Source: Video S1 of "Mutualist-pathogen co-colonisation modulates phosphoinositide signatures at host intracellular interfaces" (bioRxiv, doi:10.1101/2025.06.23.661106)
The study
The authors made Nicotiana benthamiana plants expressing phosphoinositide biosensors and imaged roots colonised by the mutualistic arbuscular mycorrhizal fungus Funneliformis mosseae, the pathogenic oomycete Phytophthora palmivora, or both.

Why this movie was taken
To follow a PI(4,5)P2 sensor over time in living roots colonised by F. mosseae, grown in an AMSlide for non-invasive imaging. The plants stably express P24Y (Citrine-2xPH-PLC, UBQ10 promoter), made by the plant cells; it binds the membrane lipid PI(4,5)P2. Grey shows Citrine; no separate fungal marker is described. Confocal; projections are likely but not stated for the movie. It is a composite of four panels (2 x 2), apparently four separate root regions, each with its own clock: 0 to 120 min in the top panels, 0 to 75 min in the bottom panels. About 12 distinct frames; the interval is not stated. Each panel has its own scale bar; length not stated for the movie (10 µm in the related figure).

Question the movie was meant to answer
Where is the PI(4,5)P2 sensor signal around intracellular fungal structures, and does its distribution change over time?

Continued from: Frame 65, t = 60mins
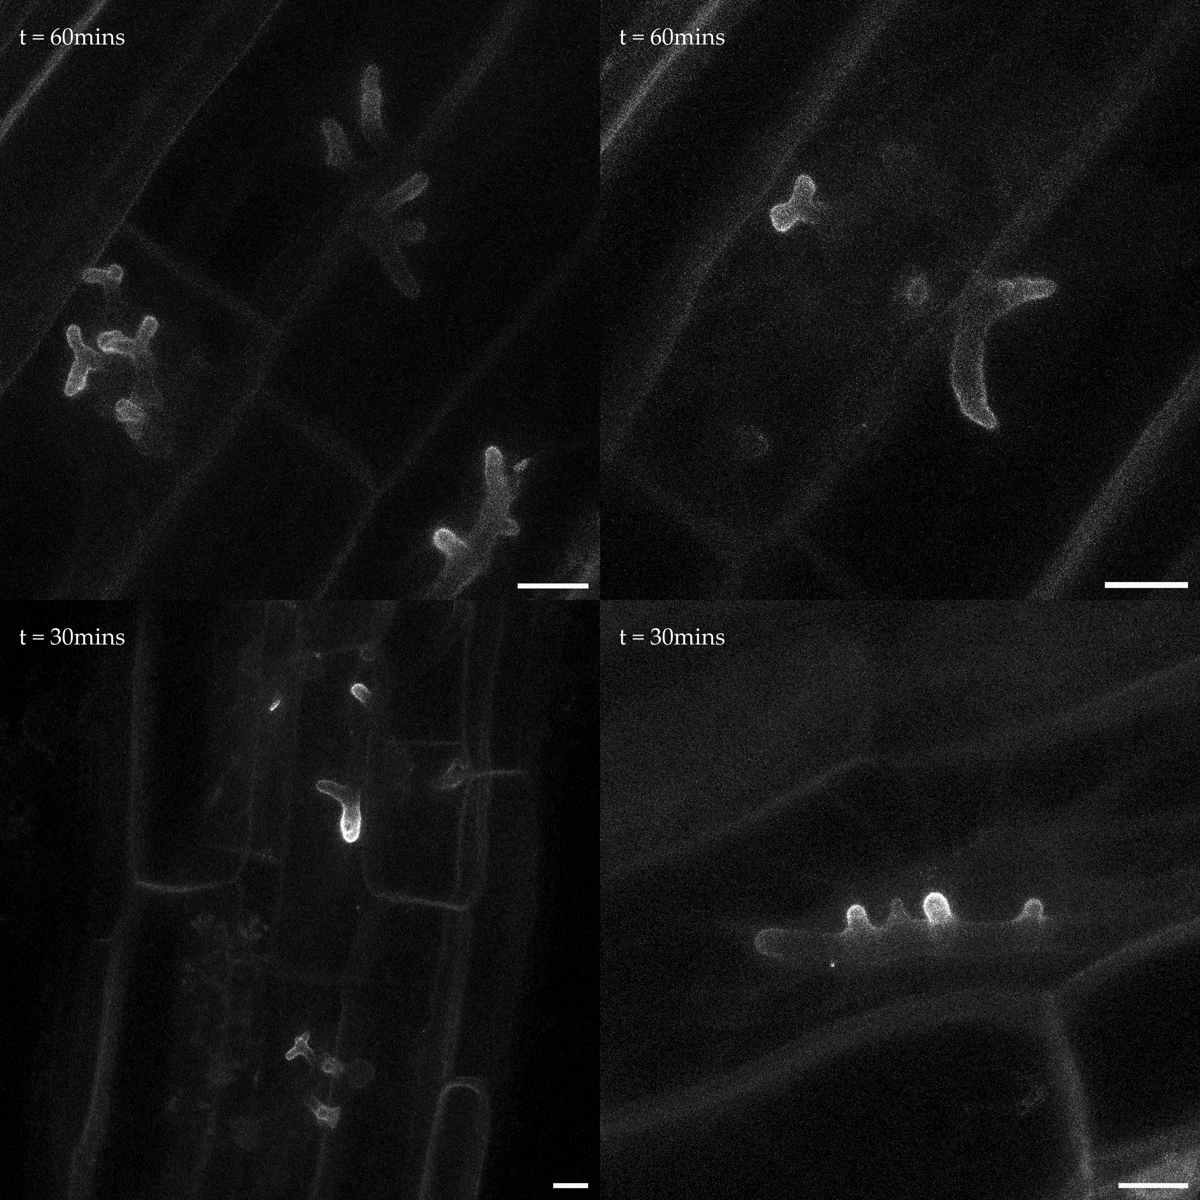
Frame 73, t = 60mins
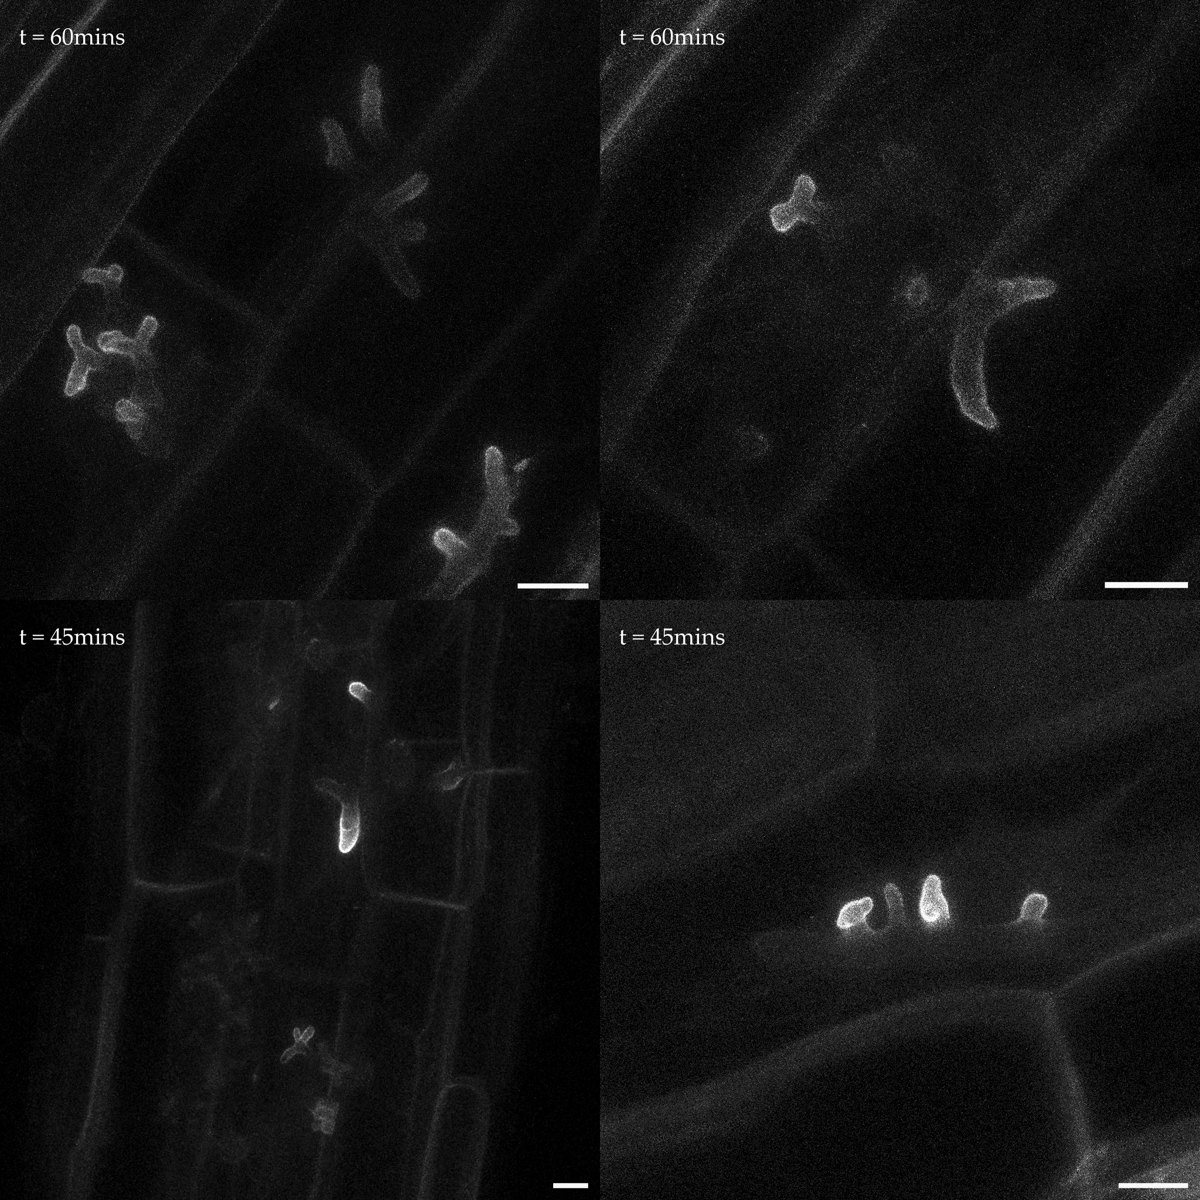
The fungus is turning the knobs on its hypha-like intrusion into short branches, and the host is extending its membrane sleeve around each one. By 45 minutes on the lower regions' clock the early leader has grown into a tapered finger, the knob nearest the main tip has broadened into a slanting head, and the farthest one has lengthened and begun to lean. P24Y now outlines most of the two brightest branches instead of only capping them, and the leader is as intense at its broad base as at its tip, while the parent trunk and main tip have almost vanished. The host may therefore keep PI(4,5)P2 high along newly added membrane for some time before lowering it, although a tip pointing toward the viewer would also give a bright base, and trunk loss may partly reflect focus.

The slender outgrowth has nearly doubled in height and overtaken the slanting head, yet stays about half as bright, so strong enrichment may not be a strict requirement for outgrowth.

In the other lower region, a three-armed branch is now X-shaped, consistent with another fork. The bright-ended intrusion, previously nearly static, has advanced by about a third of a scale bar as its side arm loses about half its signal. The upper regions have not advanced.

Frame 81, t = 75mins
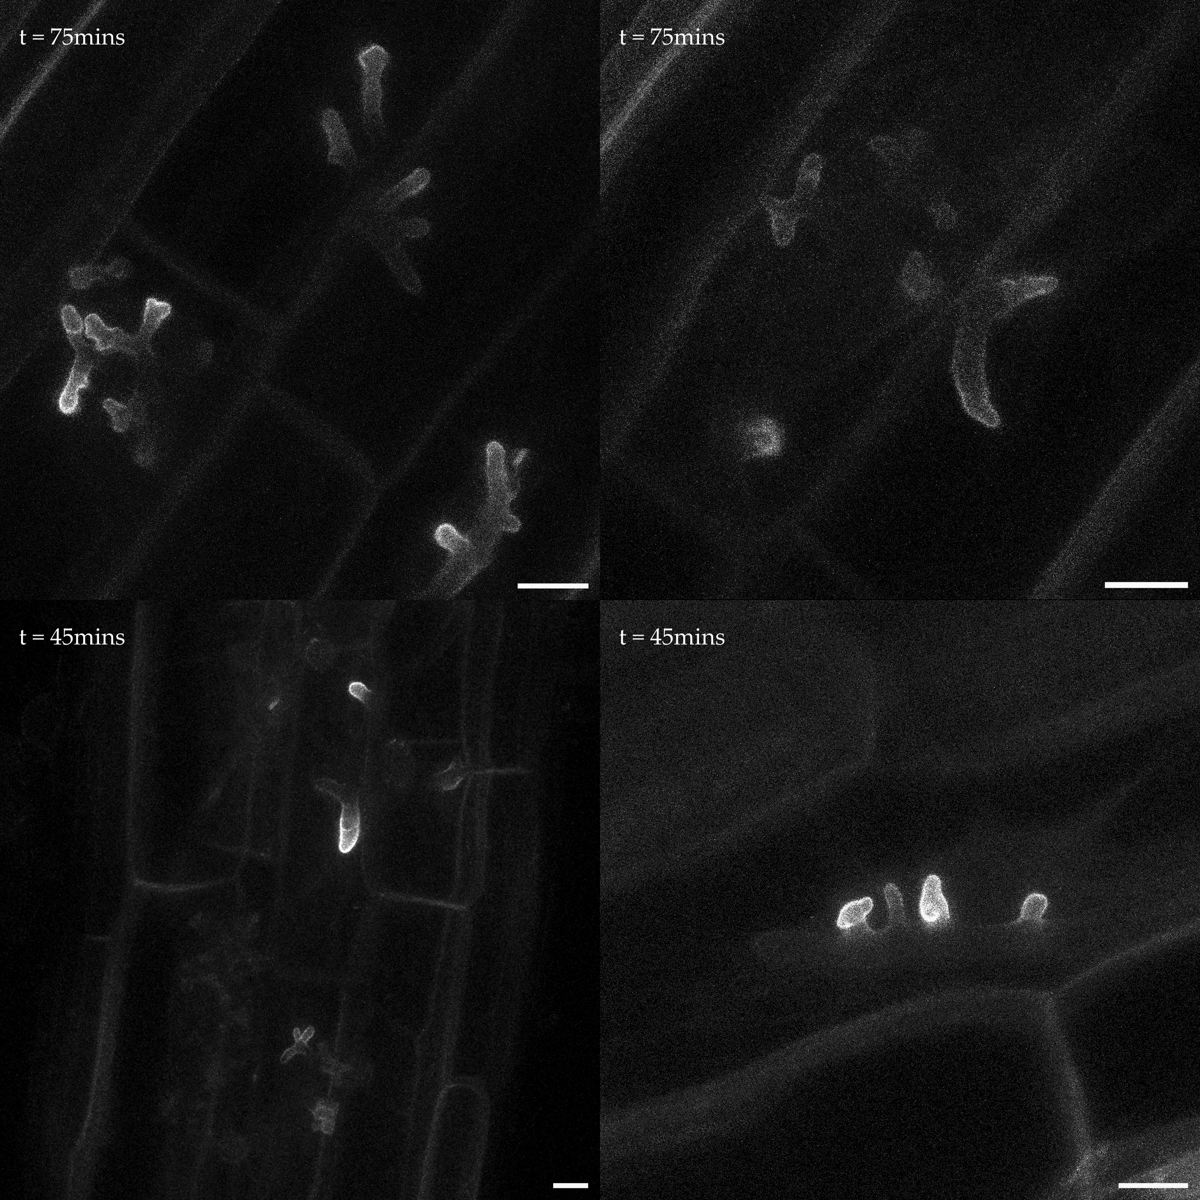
The fungus is starting another round of forking in the upper cluster, and the host is again concentrating PI(4,5)P2 on the newest ends. One daughter arm that was rounded 15 minutes ago now has a triangular head with P24Y along its edges. Its neighbour has become irregular and lobed, and another arm has lengthened, with a very bright rounded tip and a small side bump. A previously static finger in the adjacent cell has also gained a flared, bright-edged end, so slow intrusions can resume branching.

In the other upper region, the two-lobed head has longer, more angular arms but has dimmed, consistent with enrichment fading after a split. Well apart from these branches, in the same cell, a barely visible trace has become a bright lobed head, either through new enrichment or by growing into focus. Where the neighbouring heads were lost, the small ring has widened into an oval and faint outlines have reappeared, which makes the branch collapse I considered earlier less likely. The intrusion at the cell wall keeps its shape. The lower regions have not advanced.

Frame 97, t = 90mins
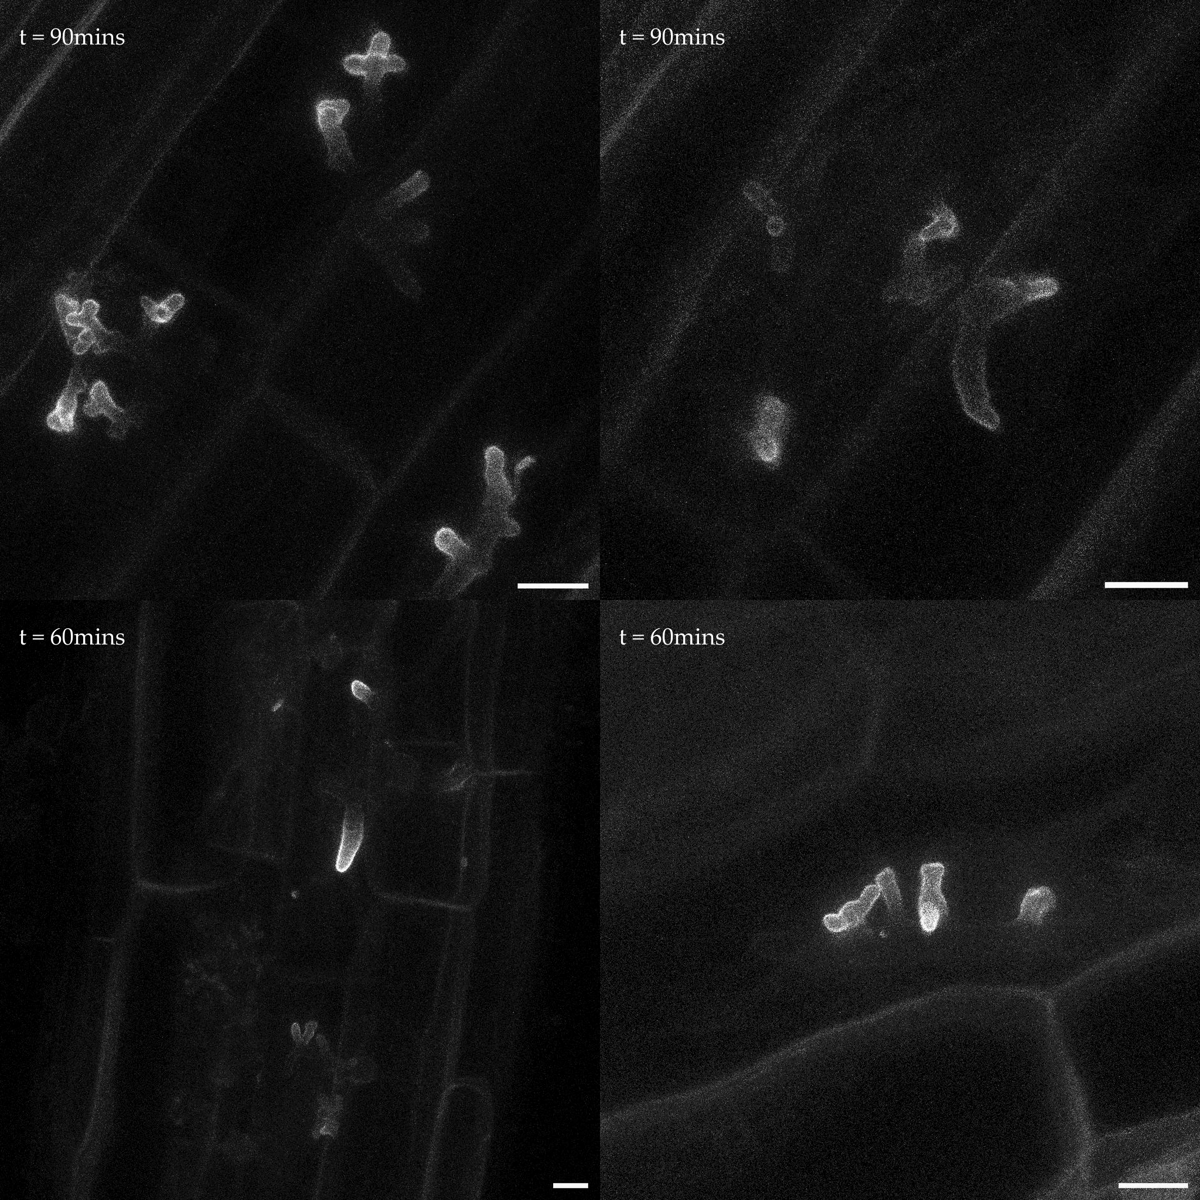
The fungus is branching in many places at once, and the host is spreading PI(4,5)P2-rich membrane over each new set of lobes. In the upper cell next to the cluster, the finger that had flared 15 minutes ago has become a cross, with three rounded lobes on its stalk, while its plain neighbour has gained a broad, bright-edged head. Within the cluster, the very bright rounded tip has widened into a lobed head, supporting the idea that enrichment can precede splitting. The long intrusion in the next cell barely changes despite the bright cap on its side branch, so enrichment alone does not predict timing.

On the hypha-like intrusion, at 60 minutes on the lower clock, the slanting branch has lengthened and the slender finger now has a brighter, flared end. Its earlier dimness may therefore have reflected focus or later enrichment, which weakens my inference that outgrowth can do without the lipid. The early leader is flat at its far end but brightest at a rounded end lying over the parent trunk, probably a second daughter that points partly toward the viewer. In the other lower region, the bright-ended intrusion has tapered and advanced by more than half a scale bar as its side arm nearly disappears; its tip is no brighter than when it stood still. Near the intrusion at the cell wall, a faint branch has acquired a bright angular head, although movement into focus could contribute, and the bright lobed head farther off has lengthened into a barrel.

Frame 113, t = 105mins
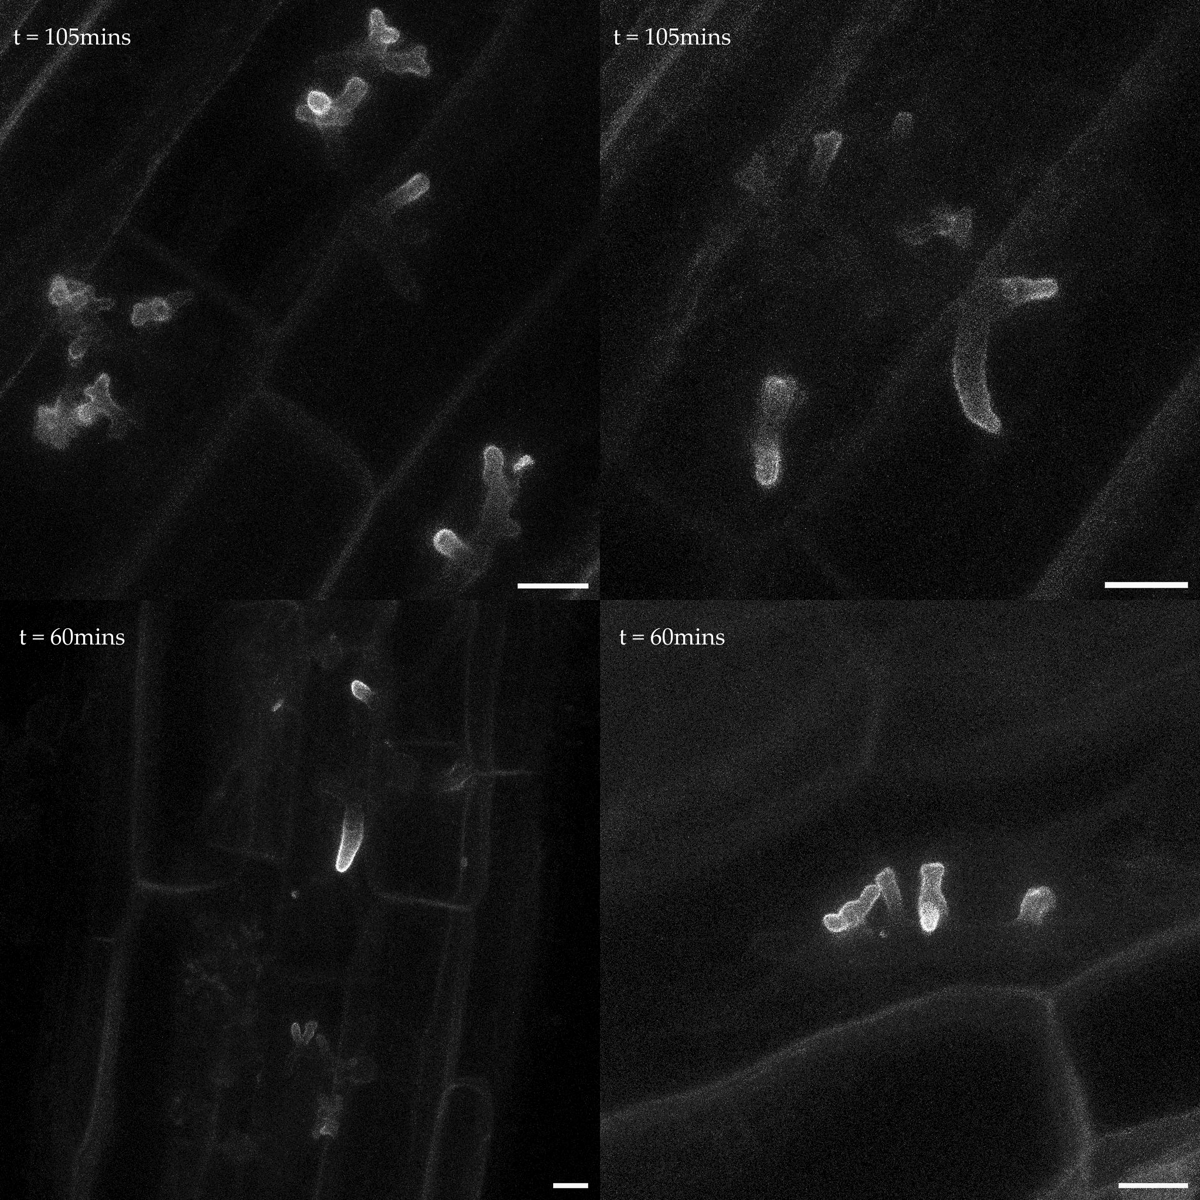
The fungus is adding another tier of branches, and the host's PI(4,5)P2 enrichment is moving outward onto the newest lobes. Beside the upper cluster, the cross has resolved into two diverging heads, and the broad-headed neighbour has split into several lobes. There P24Y is intense on one rounded lobe, perhaps brightened by being seen end-on, and weak on another. Within the cluster, the lobed head that came from the very bright tip is now wider, more ragged and much dimmer. This fits enrichment before splitting and decline afterwards, though its blurred edges suggest some loss of focus.

In the other upper region, the barrel-shaped branch has lengthened by about equal amounts at both ends, with P24Y capping each and a dimmer middle, as expected if two daughters are growing apart. The angular head near the wall has become lobed and faded, and a small triangular head and a faint stub have come into view in the same cell. The intrusion at the cell wall keeps its outline and bright tips, so the host can maintain PI(4,5)P2 without visible extension. Of three fingers sharing one trunk at the wall beyond the cluster, one brightens strongly while its sisters fade and none lengthens, so the host can also raise the lipid at one tip without growth there. The lower regions have not advanced.

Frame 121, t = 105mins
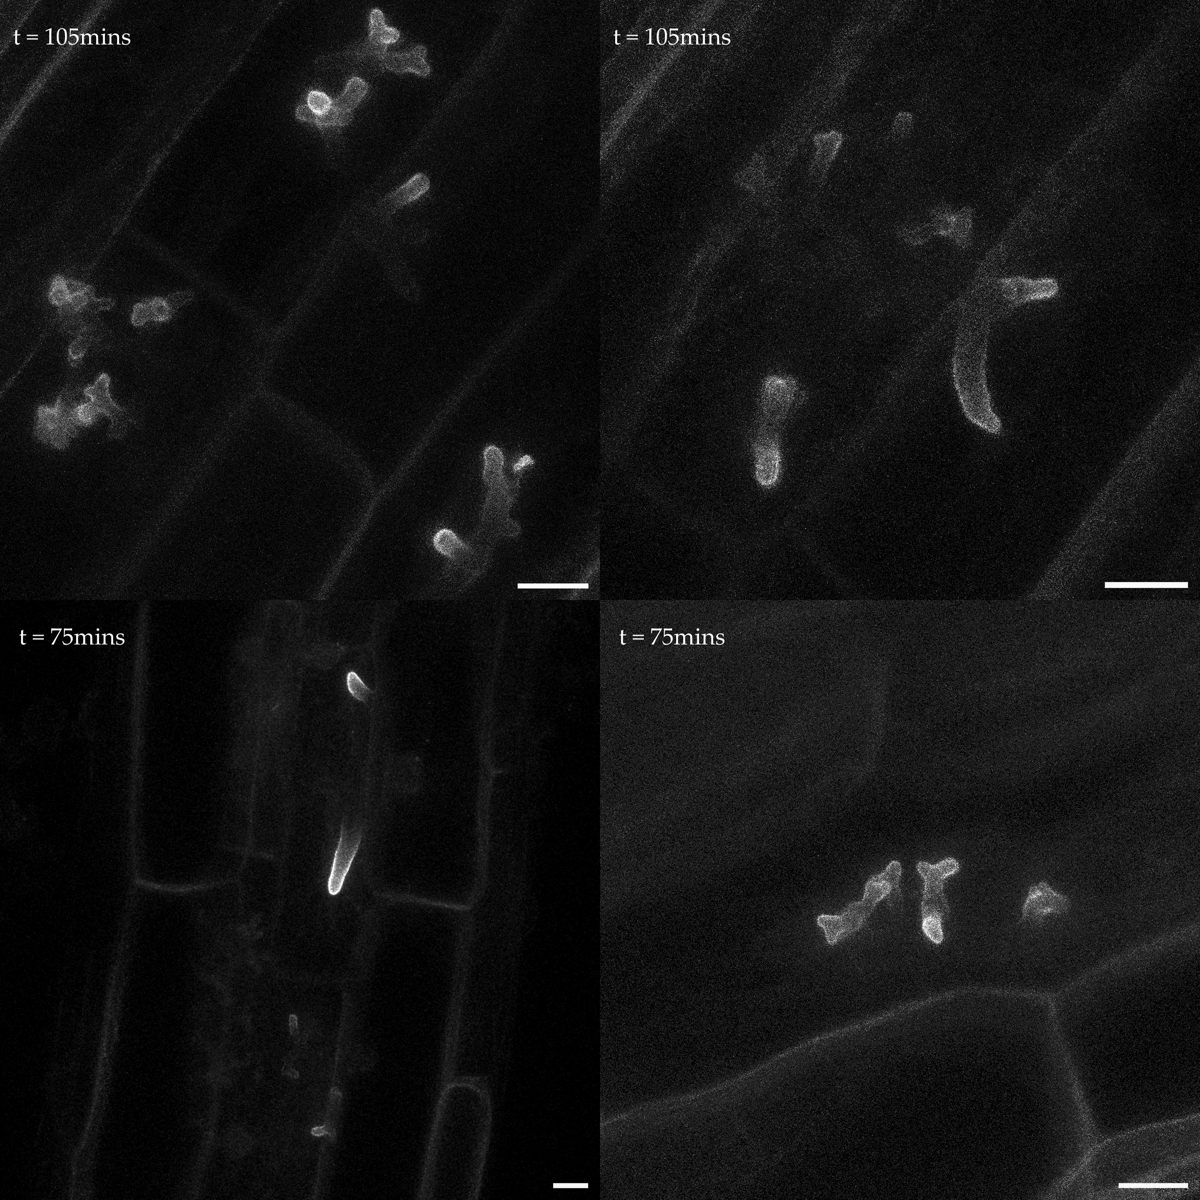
The fungus is elongating one intrusion while forking others, and the host's PI(4,5)P2-rich membrane follows both kinds of growth. In the lower region with the tapered intrusion, now at 75 minutes on its own clock, the tip has advanced by roughly two-thirds of a scale bar in 15 minutes, slightly more than in the interval before, while nearby cell walls stayed in place, so this is not drift. P24Y outlines the tip and flanks but fades toward the rear, and the bright zone has moved forward with the tip. The host probably renews the lipid at the front while depleting it behind, though the rear may also slope out of focus. A short bright stub in line with it has also lengthened slightly.

On the hypha-like intrusion, the early leader's flat end has opened into two unequal arms while its brightest end, over the parent trunk, extends the opposite way. The slanting branch has a notched, angular end, and the farthest knob has become lobed. These branches now fork like those elsewhere. The leader's dimmer end is the one that has split, so peak enrichment and splitting do not always coincide at one tip.

The paired fork and fine cluster in the tapered intrusion's region have largely disappeared, most likely through a focus shift rather than collapse, since cell borders there fade as well. The upper regions have not advanced.

